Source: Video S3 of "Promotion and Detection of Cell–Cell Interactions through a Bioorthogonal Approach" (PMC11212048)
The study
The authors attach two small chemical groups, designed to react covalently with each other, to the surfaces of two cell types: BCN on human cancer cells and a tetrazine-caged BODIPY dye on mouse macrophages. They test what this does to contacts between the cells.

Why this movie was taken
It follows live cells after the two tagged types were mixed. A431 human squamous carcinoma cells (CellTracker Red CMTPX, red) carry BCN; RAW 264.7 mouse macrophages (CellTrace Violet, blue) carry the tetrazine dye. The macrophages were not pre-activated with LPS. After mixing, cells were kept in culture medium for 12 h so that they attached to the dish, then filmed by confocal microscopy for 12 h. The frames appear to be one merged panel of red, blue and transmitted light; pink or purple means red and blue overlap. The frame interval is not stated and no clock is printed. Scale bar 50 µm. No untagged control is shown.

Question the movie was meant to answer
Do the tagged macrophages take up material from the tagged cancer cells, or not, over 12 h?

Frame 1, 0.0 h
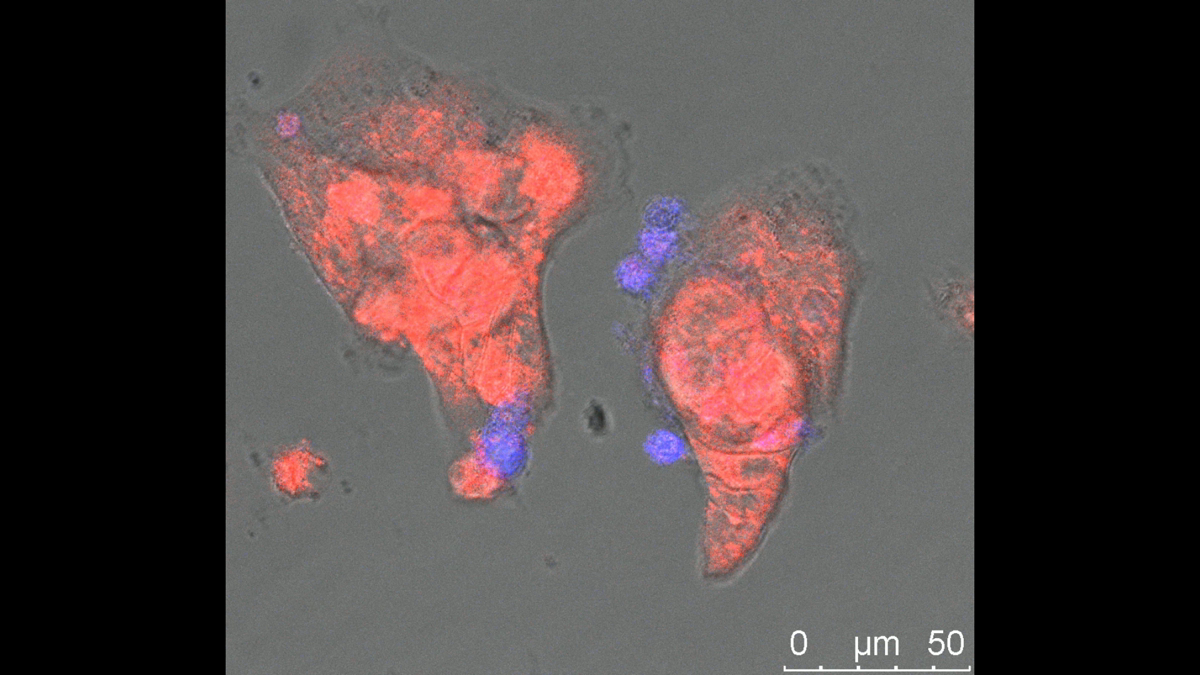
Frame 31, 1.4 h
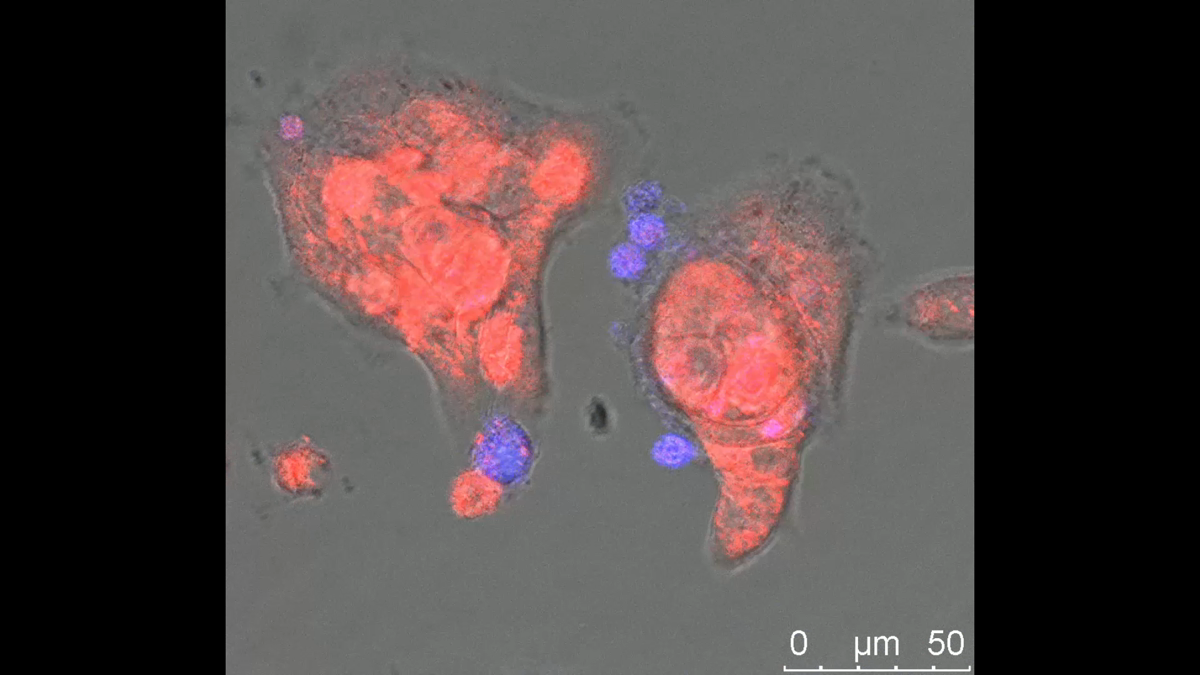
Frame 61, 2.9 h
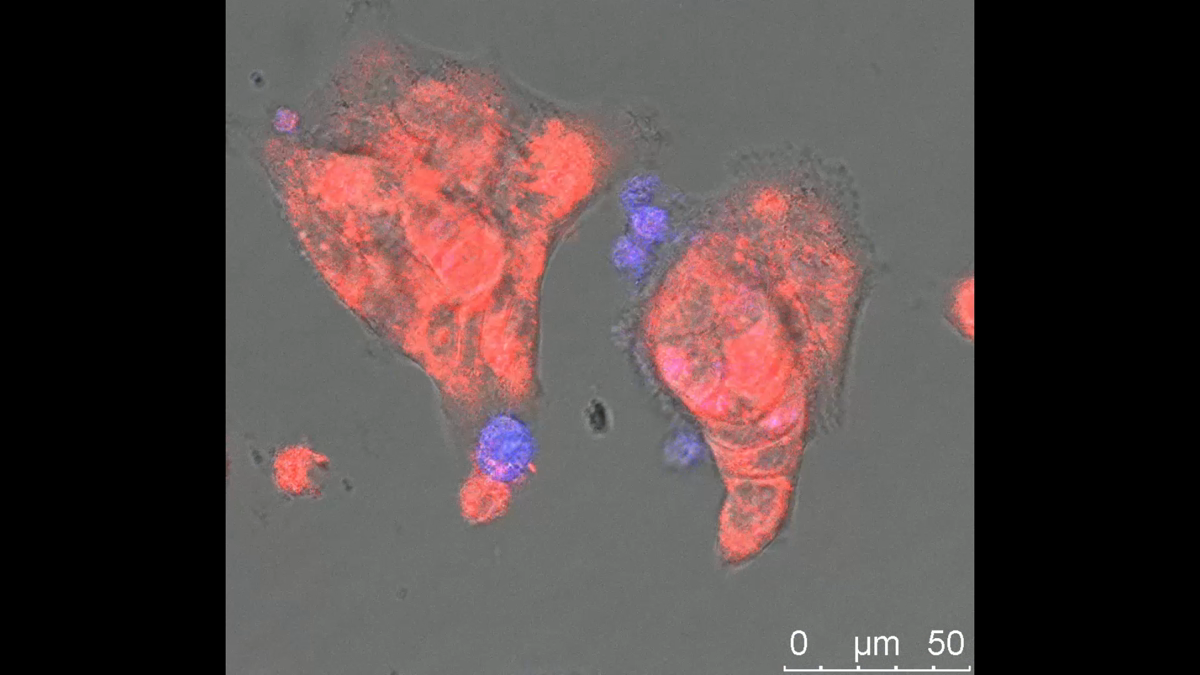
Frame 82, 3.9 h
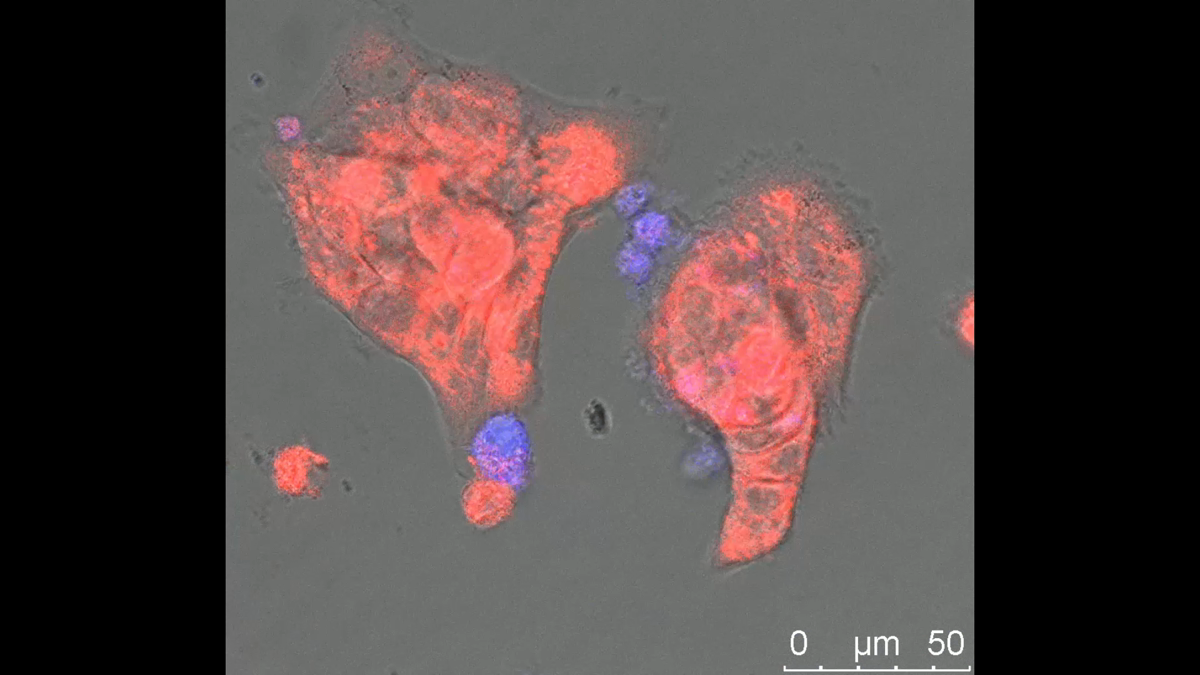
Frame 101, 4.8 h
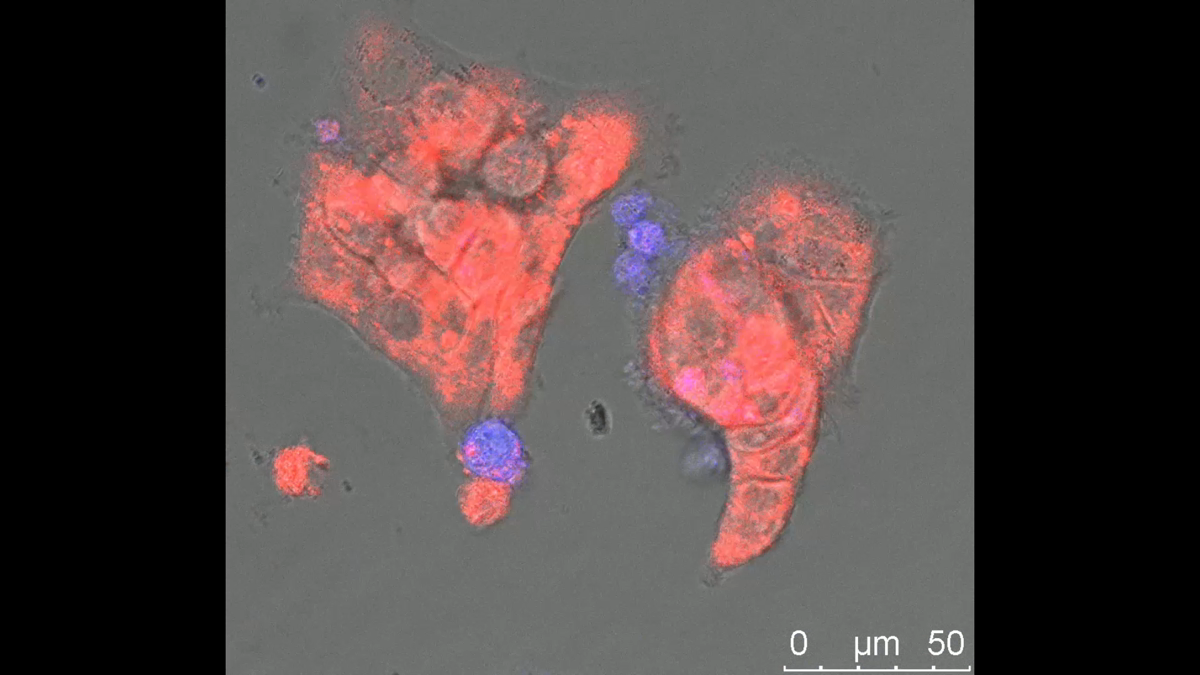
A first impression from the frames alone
The lone macrophage moves against the island and fades while double-labelled bodies nearby in the island brighten. Seen: the lone CellTrace Violet macrophage is bright until about 2.1 h. It shifts several micrometres toward the A431 edge, is dim by 2.9 h, is a grey-violet blur from 3.4 to 5.8 h and is not distinct afterwards. Over 3.4-6.8 h, double-labelled bodies in the adjoining part of the island become compact and bright. The notes put the dimming down to focus and did not link the two events. Inference: the macrophage may have climbed over the island, squeezed between A431 cells, or died and been eaten by tumour cells. Any of these would supply violet material to the island, opposite to the transfer the movie was designed to test. The chain macrophages stay in focus while this cell fades, so a whole-field focus change alone explains it poorly, but this cell could have lifted on its own. The bodies are smaller than a macrophage, so entry of a whole intact cell is not shown.

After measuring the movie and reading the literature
Fading macrophage beside tumour island probably leaves focus
One macrophage touching a clump of cancer cells fades while violet-and-red spots grow in the clump, but its blurred ghost stays outside, 17-26 micrometres from the two spots measured, so it more likely left the focal plane than was eaten, though no depth data exist to prove it.

The decisive test, a z-stack or raw violet channel, is not available. What follows concerns one macrophage beside one island in one movie, of 26 distinct images.

The first reader's pixels are right; the suggested link is not supported. On the supplied clock the macrophage holds its violet until 1.9 h, then falls to about 40% at 2.9 h and 10% at 5.3 h. It shifts about 13 µm, but the tumour edge moves with it: the gap stays near 7 µm until 3.8 h and only then narrows to 3.5 µm. So most of the movement is a cell keeping contact with a moving sheet.

In transmitted light it loses detail and becomes a smooth ghost outside the edge until about 7.2 h. No violet is seen crossing. The three-cell chain later loses violet about six-fold in an hour, also leaving grey ghosts, without a rise in the island's bodies. A fixed speck changes contrast slowly from about the time of the fade. This favours the cell leaving the section. Against it: the chain ghost keeps its area while the lone ghost shrinks six-fold, violet does not clearly broaden, and neighbours stay bright to 4.8 h. Death, detachment or being covered by the sheet therefore remain, and I give focus 65%.

The double-labelled bodies are not red bleed-through. Three of 4 listed bodies are visible before the fade; one appears after. The flank body lies 23 µm from the macrophage at 2.9 h, is equally bright at 2.9 and 5.8 h and peaks at 10.1 h. Over 14 steps its gains do not track the macrophage's losses (r = 0.07, p = 0.39), a weak test. Against this, levels are anticorrelated (r = -0.88), the largest proportional rise shares its step with the steepest fade, and island violet is higher after 6 h. The flank fringe gives almost the same anticorrelation (r = -0.86), so the level trend does not single out this macrophage. A body in the other island also appears with no fading neighbour.

Fig 7a prints before and after without comment; Figs 6, 7b-d, S9 and S10 do not address it. A431 taking in immune cells is known, weakly for myeloid lines (PMC3610684); nothing new is established.

Verdict: fade seen; cause and violet source untested. Probably a focal effect beside unrelated bodies; transfer from this macrophage remains possible at about 8%.

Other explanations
1. Whole macrophage internalised by A431 (cell-in-cell): about 4%. For: gap narrows, ghost shrinks at the edge; A431 is a known host. Against: 0 violet objects seen crossing; measured bodies 17-26 µm away. Final position after 7.2 h unseen.

2. Macrophage dies, rounds, detaches or is covered by the sheet: about 25% as the cause of the fade. For: shrinking ghost, unlike the chain. No death marker; cannot be tested. Feeding the bodies by this route is about 8%: B1 is 19k at both 2.9 and 5.8 h while the macrophage loses about 50k; step correlation r = 0.07.

3. Bodies fed by violet material on the flank fringe: about 30% as source. For: nearer; falls from 32k to 12k by 2.9 h. Against: step changes do not track B1 well either (r = 0.23); fringe may be going out of focus too.

4. Photobleaching: under 3%; neighbours keep violet.

5. Bodies are macrophages over or under the island, autofluorescence, or dead cells: about 30% together; no unlabelled or untagged time-lapse.

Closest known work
Nearest opened: PMC3610684. A431 takes in NK, T and B lines (+++), U937 (+) and HL-60 (±); mouse LAK cells also enter A431. Same: A431 as host, immune guest. Differs: RAW 264.7 not in the passages read; there entry was seen, here it was not. Left as new: nothing established; only an untested possibility of violet transfer from tethered macrophages.
PMC8325834 (opened by word search, no matching passages; abstract): cancer lines engulf blood mononuclear cells.
PMC6695441 (not opened): non-professional phagocytosis in normal cells.
PMC11967428, PMC12121793 (not opened): tumour cells acquire immune-cell proteins by trogocytosis.
PMC11212048 (source, opened): the opposite direction only.

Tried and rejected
Repeated frames: only 26 distinct images. XY drift: about 2 px at most on the speck, against a 46 px shift. Photobleaching: rejected. Red bleed-through: rejected. Whole-field focus shift as sole cause: rejected. Raw speck contrast as focus proof: partly confounded by background noise (2.8 at the first image, 1.2 later); after correction it still rises, only slightly at fade onset. Chain ghost as a full match for the lone ghost: failed on area. Violet width: did not discriminate. Step correlation: no link found, but with 14 steps its power is low and it has no positive control. Violet loss-gain budget: unusable in one section of a display-scaled merge.

